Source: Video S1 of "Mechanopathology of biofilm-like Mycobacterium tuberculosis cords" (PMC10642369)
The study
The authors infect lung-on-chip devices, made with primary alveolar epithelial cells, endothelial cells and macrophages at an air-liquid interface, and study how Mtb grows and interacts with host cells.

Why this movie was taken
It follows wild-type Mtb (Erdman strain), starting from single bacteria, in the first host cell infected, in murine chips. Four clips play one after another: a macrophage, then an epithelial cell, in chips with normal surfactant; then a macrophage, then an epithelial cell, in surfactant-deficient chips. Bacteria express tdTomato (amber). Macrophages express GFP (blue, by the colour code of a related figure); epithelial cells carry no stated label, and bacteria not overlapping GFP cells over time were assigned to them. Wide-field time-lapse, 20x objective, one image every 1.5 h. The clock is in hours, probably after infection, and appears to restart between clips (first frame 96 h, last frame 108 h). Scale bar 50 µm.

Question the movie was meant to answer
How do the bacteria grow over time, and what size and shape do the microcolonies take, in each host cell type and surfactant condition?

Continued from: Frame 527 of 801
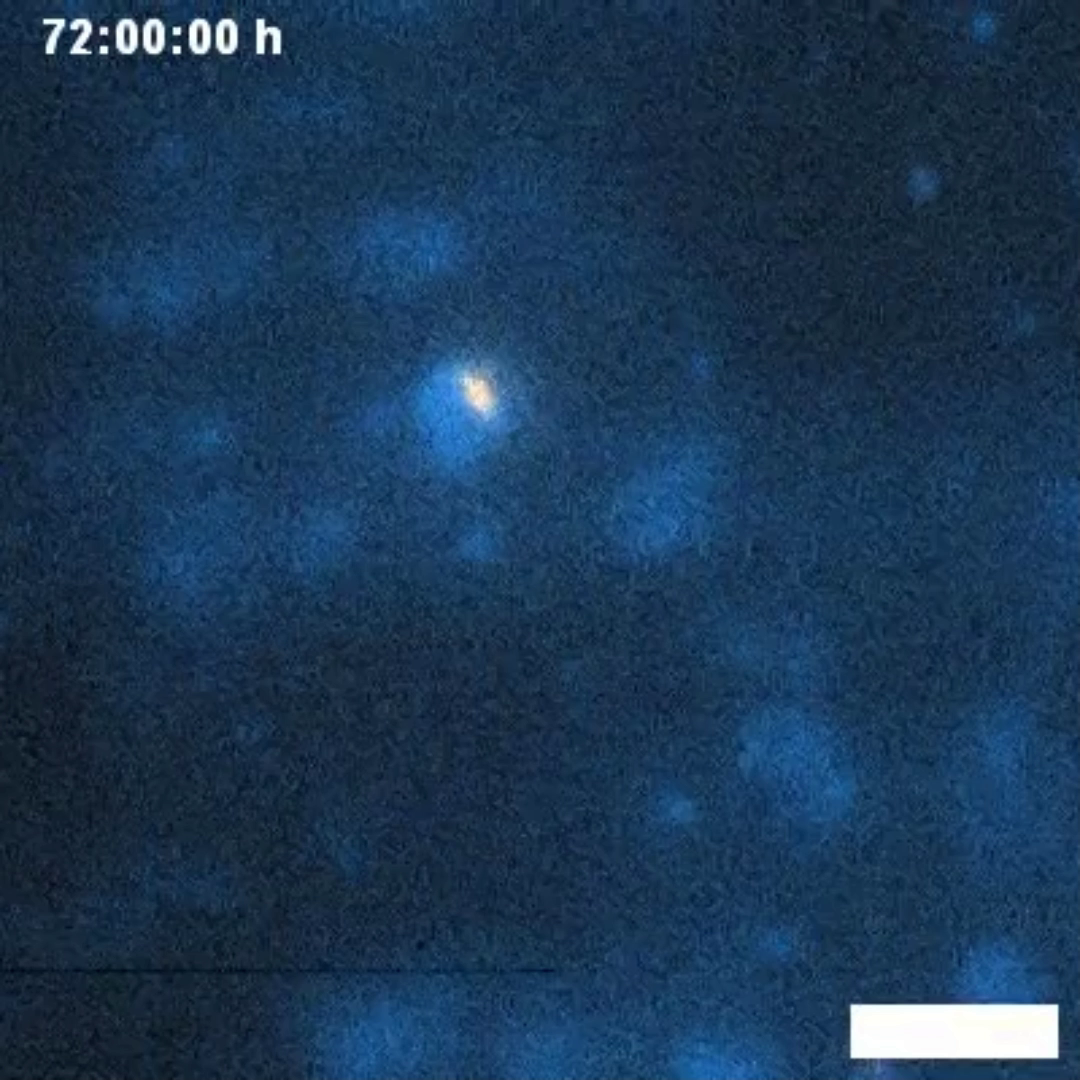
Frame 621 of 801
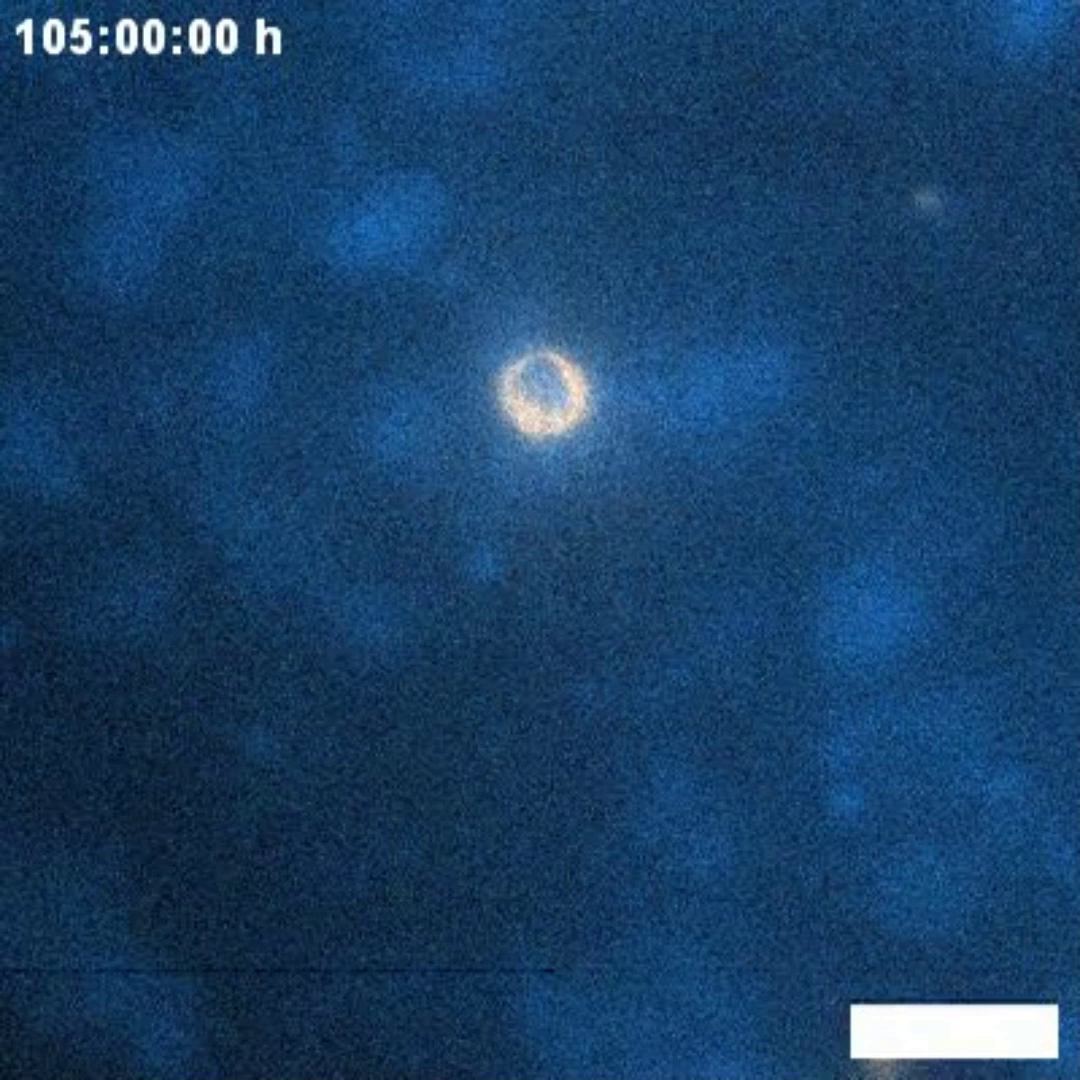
The bacteria are growing quickly, and their cohesive bundle curves around a GFP-positive body until it forms a ring. The tdTomato rod, about 12 µm long at 72 h, reaches roughly 20 µm at 87 h, is a crescent by 90 h, a C by 96 h and a closed ring at 105 h, about 48 µm around along its midline. That is about fourfold in 33 h, against about 2.5-fold in the first macrophage, consistent with faster growth without normal surfactant. Sliding or thinning of the bundle could inflate length, and this remains one microcolony.

Between 76.5 and 78 h the bundle and the macrophage's GFP shift about 15 µm while a small spot nearby stays put, so the host probably carried it. From about 88.5 to 100.5 h, GFP lies on the cord's concave side. The ring's outer width, about 23 µm, is close to that of the original rounded macrophage, so the cord may be growing along the cell margin or around the nucleus or a vacuole; without a nuclear or membrane marker these cannot be separated. By 105 h that GFP no longer stands out from the tdTomato glow. The macrophage may have died, left or spread thin; in other work, Mtb clumps kill the macrophages that take them up and keep growing in the dead cell (PMC5319838).

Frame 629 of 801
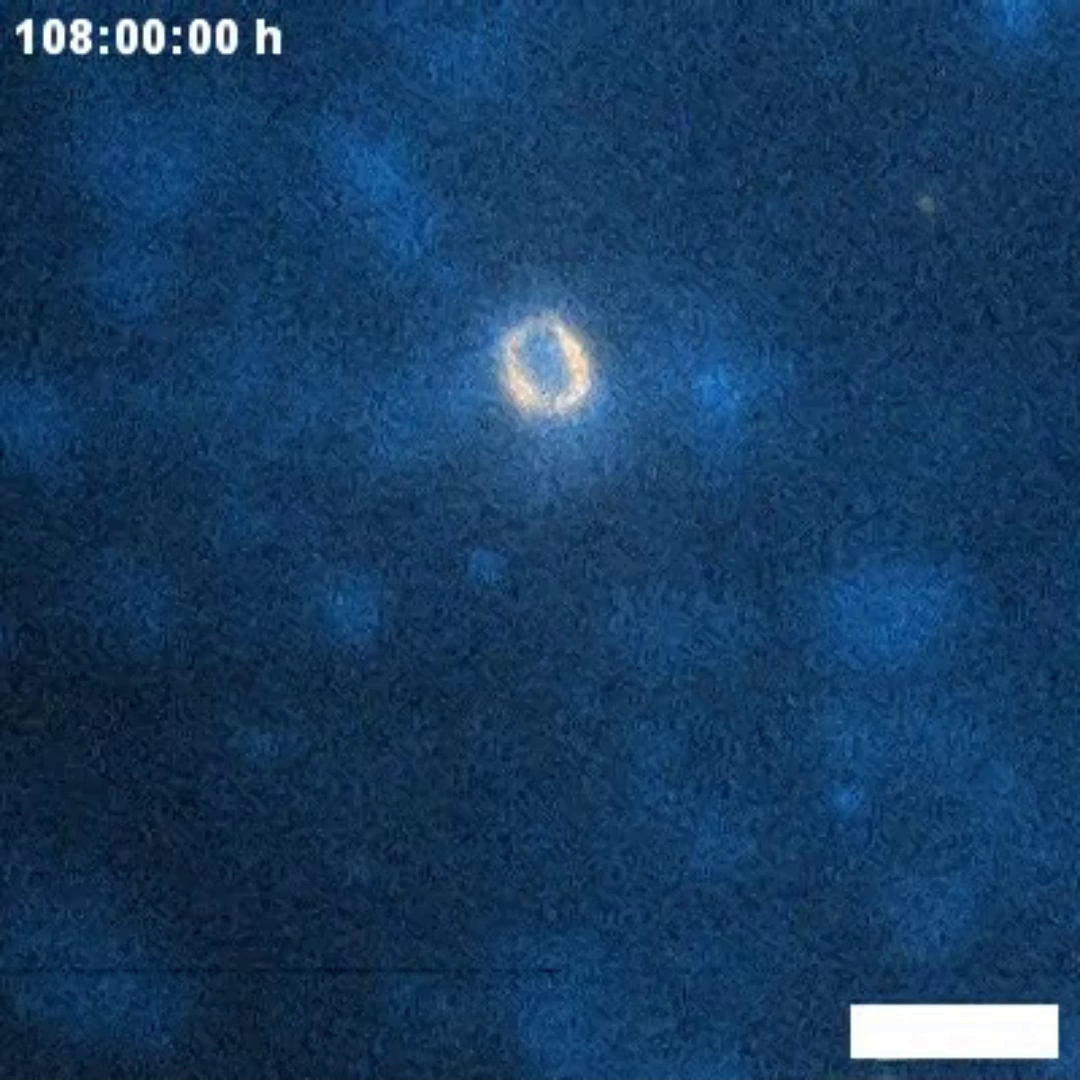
The bacteria hold together as a ring-shaped cord that is being moved and reshaped, probably by host cells. The tdTomato ring is nearly circular at 105 h. By 108 h it has become an upright oval, about 24 by 25 µm, and its centre has shifted about 6 µm while a small GFP-positive spot nearby stays put, so this is not field drift. Mtb has no means of moving itself this way, so host crawling or cytoskeletal forces are the likely cause, though contact with neighbouring cells could also push it.

The ring's midline lengthens from about 48 to 55 µm and its hole opens. Growth at its earlier pace would add about this much in 3 h, but daughters sliding along one another, or a slight tilt, could contribute. No GFP inside or around the ring clearly exceeds the glow of the tdTomato itself, so an intact host macrophage can no longer be shown and the assignment rests on the earlier overlap. Uninfected macrophages nearby also change shape, one narrowing into a strip.

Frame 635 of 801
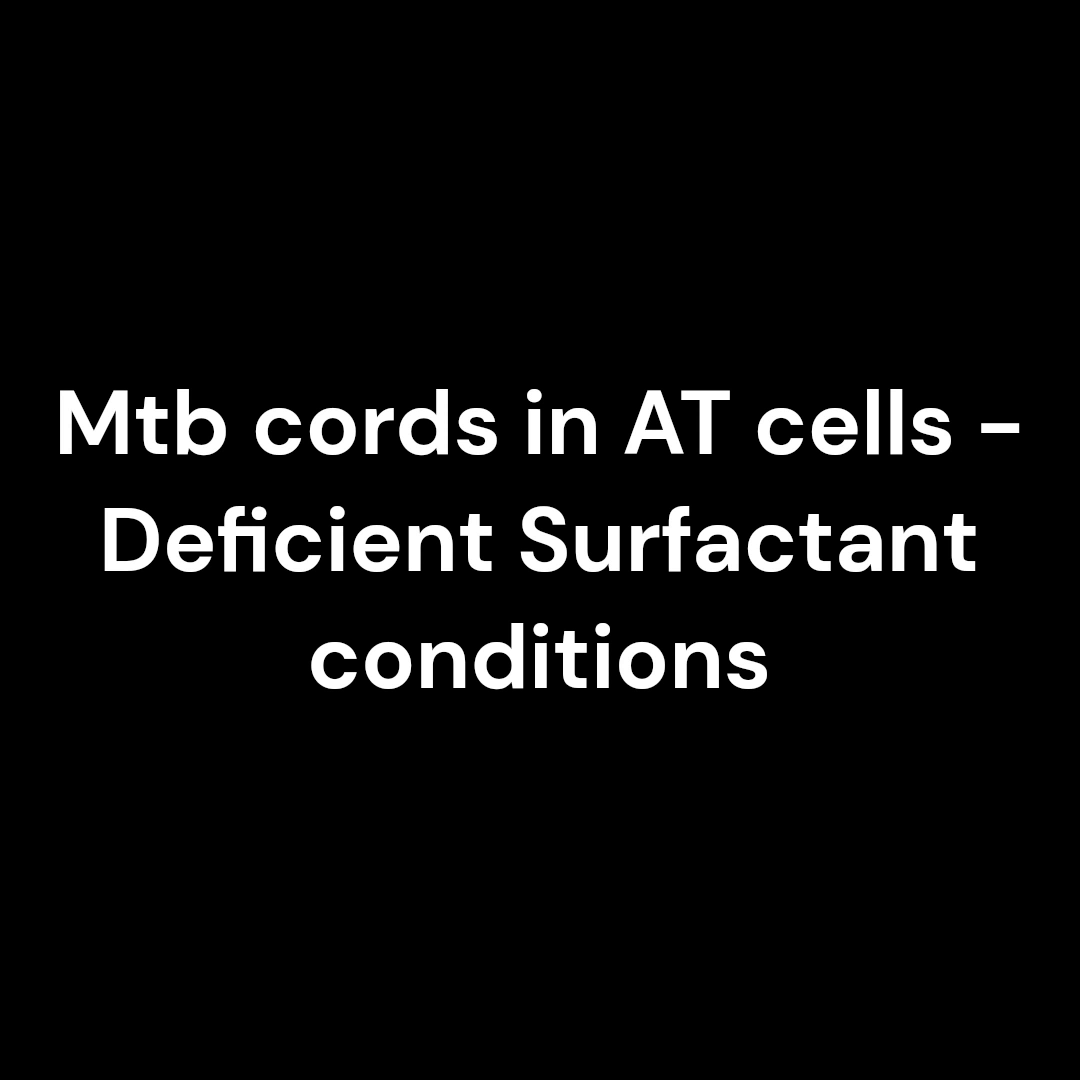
No new growth is shown: the macrophage clip ends at 108 h with the bacteria still a closed, ring-shaped cord and no macrophage GFP clearly distinguishable at it. Over 36 h the tdTomato cord lengthened about 4.5-fold, from 12 to 55 µm, against roughly 2.7-fold (9 to 24 µm) over the same span in the normal-surfactant macrophage. If length tracked bacterial number, those would be doublings of about 16.5 and 25 h, but sliding, packing and blur make both rough, and projected area, less reliable in the faint first clip, rose by similar factors. The daughters stayed together, so cohesion does not appear to need normal surfactant.

The title card now introduces epithelial (AT) cells with deficient surfactant. The normal-surfactant epithelial bundle lengthened about 1.6-fold in its first 36 h. A faster gain here would suggest that surfactant loss favours Mtb outside macrophages too, as reported on average for such chips (PMC7735758), perhaps by acting on the bacteria themselves or through altered epithelial cells. A similar gain would point toward a macrophage-dependent effect, though single microcolonies cannot settle it.

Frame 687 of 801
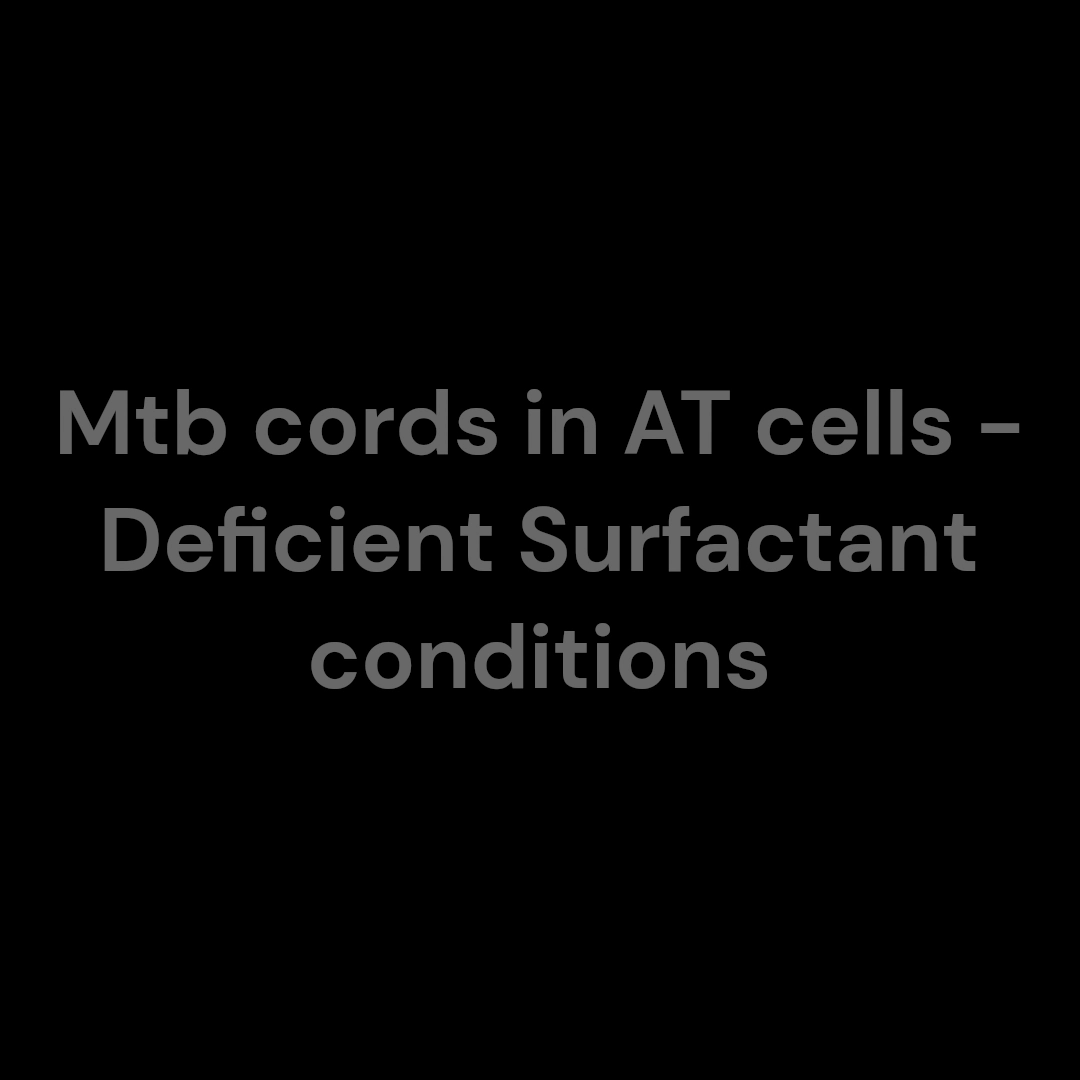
The bacteria and their hosts cannot be followed over this interval, because the title card for epithelial (AT) cells in surfactant-deficient chips stays up and then fades. The growth evidence therefore remains the three earlier cords, and nothing here changes their reading.

Besides growth rate, the last infection can test what shapes a cord. In the surfactant-deficient macrophage, the bacteria curved into a ring while probably being carried by a motile host; in the probable epithelial cell they stayed in place and only kinked. Epithelial cells are anchored to their neighbours by junctions, so a stationary, straighter or gently bent cord would fit the idea that a mobile, rounded macrophage bends the bundle. A tight curl without GFP around it would instead point to buckling of adhering daughters, or to confinement in any host cell. The epithelial assignment will again rest on lasting separation from macrophage GFP.

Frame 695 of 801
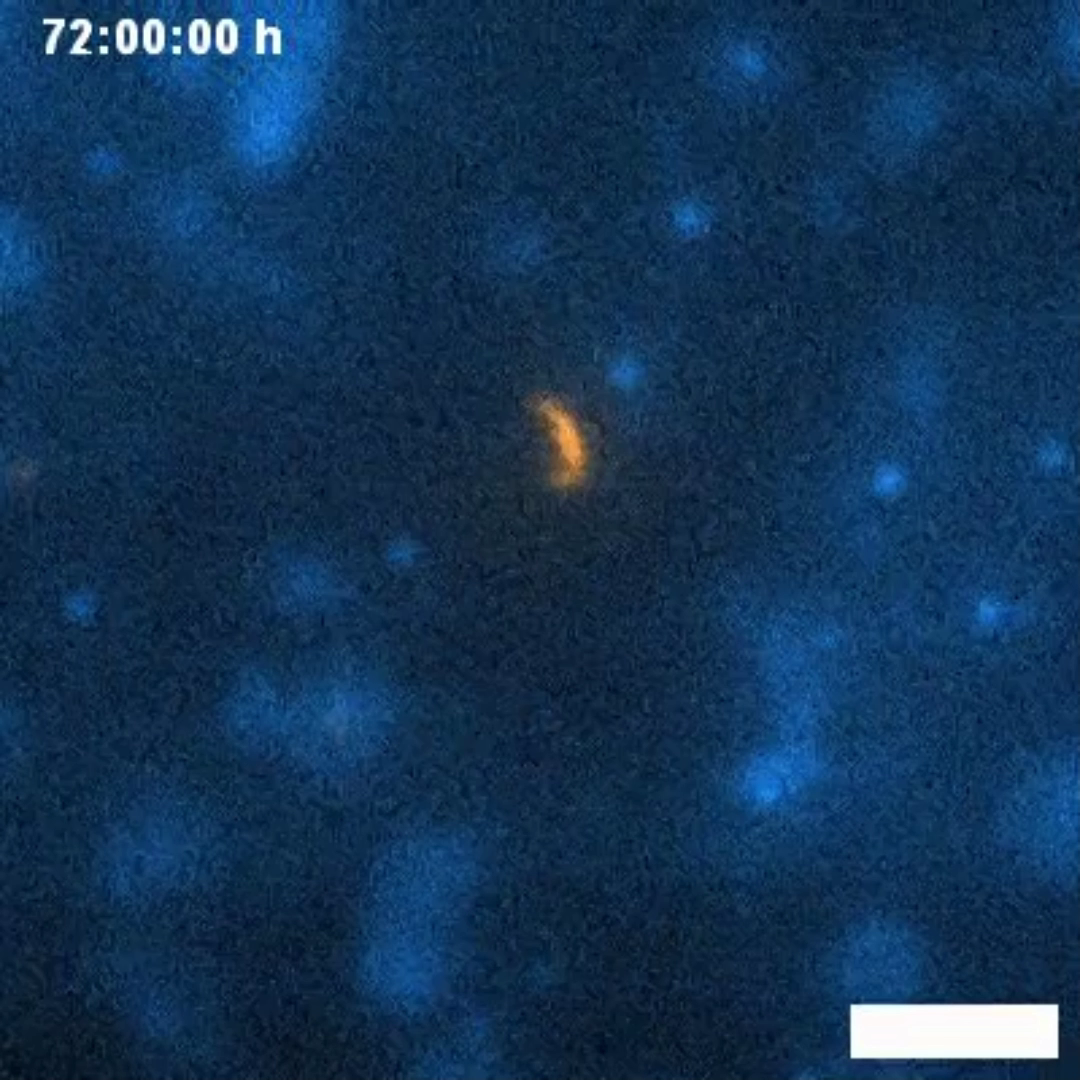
The last infection is already an aligned, multi-bacterial cord when the clip opens, probably in an unlabelled epithelial cell. At 72 h the tdTomato bundle is about 22 µm along its curve and 6 µm wide, too large for one bacillus, so any single-bacterium stage came before this view. At the same clock time the surfactant-deficient macrophage's bacteria measured about 12 µm, and the normal-surfactant epithelial bundle reached only about 17 µm at 121.5 h. That would fit faster early growth without surfactant, but a larger starting clump or earlier uptake would look the same; only growth from here can help.

The cord is already bent, with a hooked end, and no resolvable macrophage surrounds it, so bending apparently does not need a macrophage. The closest GFP-positive object, a small spot roughly 10 µm away, could be a macrophage fragment or a rounded cell. Most macrophages are blurred, so a dim or out-of-focus one over the cord cannot be excluded. A faint tdTomato spot at the field's edge has no assignable host.

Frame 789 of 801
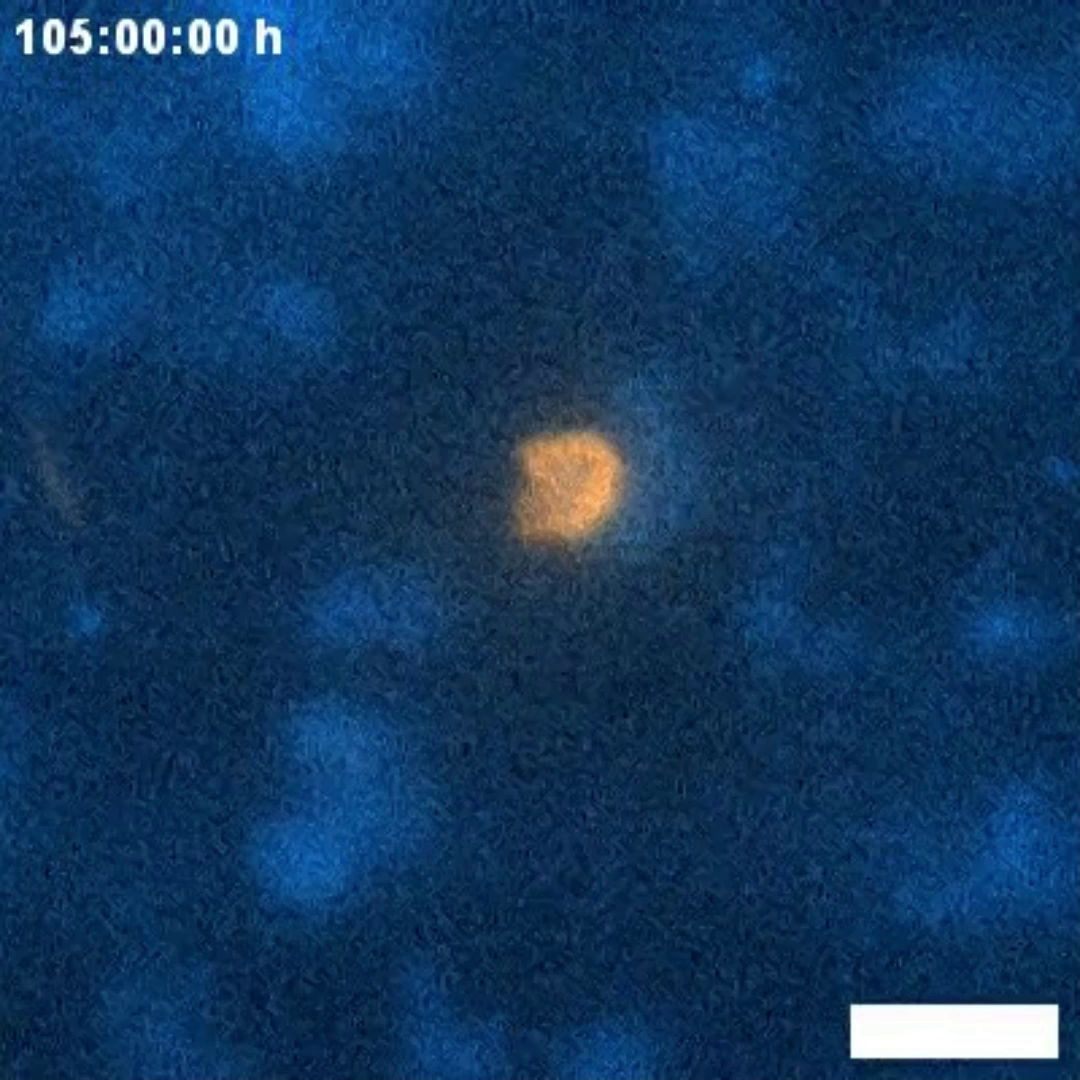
The bacteria keep replicating as one adherent mass, and their cord thickens, curls and closes on itself, probably inside an unlabelled epithelial cell. The tdTomato cord lengthens from about 22 to 30 µm by 87 h while thickening, becomes a C by 93 h, and nearly closes its hollow between 99 and 105 h to form a mottled, notched mass about 27 µm across. Projected area rises roughly fourfold in 33 h, against about 1.8-fold for the normal-surfactant epithelial bundle over an equal span. That is consistent with faster growth without surfactant, as reported on average for such chips (PMC7735758), although starting sizes differ and blur or folding could contribute.

Elongating, adhering daughters may buckle, or a host boundary may confine them. A macrophage may also take part: from about 84 h a diffuse GFP-positive cell lies against the cord's convex side, around the small spot seen there from the start, slides along the cord by about 97.5 h, and partly overlaps its edge at 105 h. It may be pushing on the cord or trying to engulf it, which makes the epithelial assignment less secure.

The faint tdTomato spot at the field's edge is now a streak of about 25 µm, probably a second growing cord.

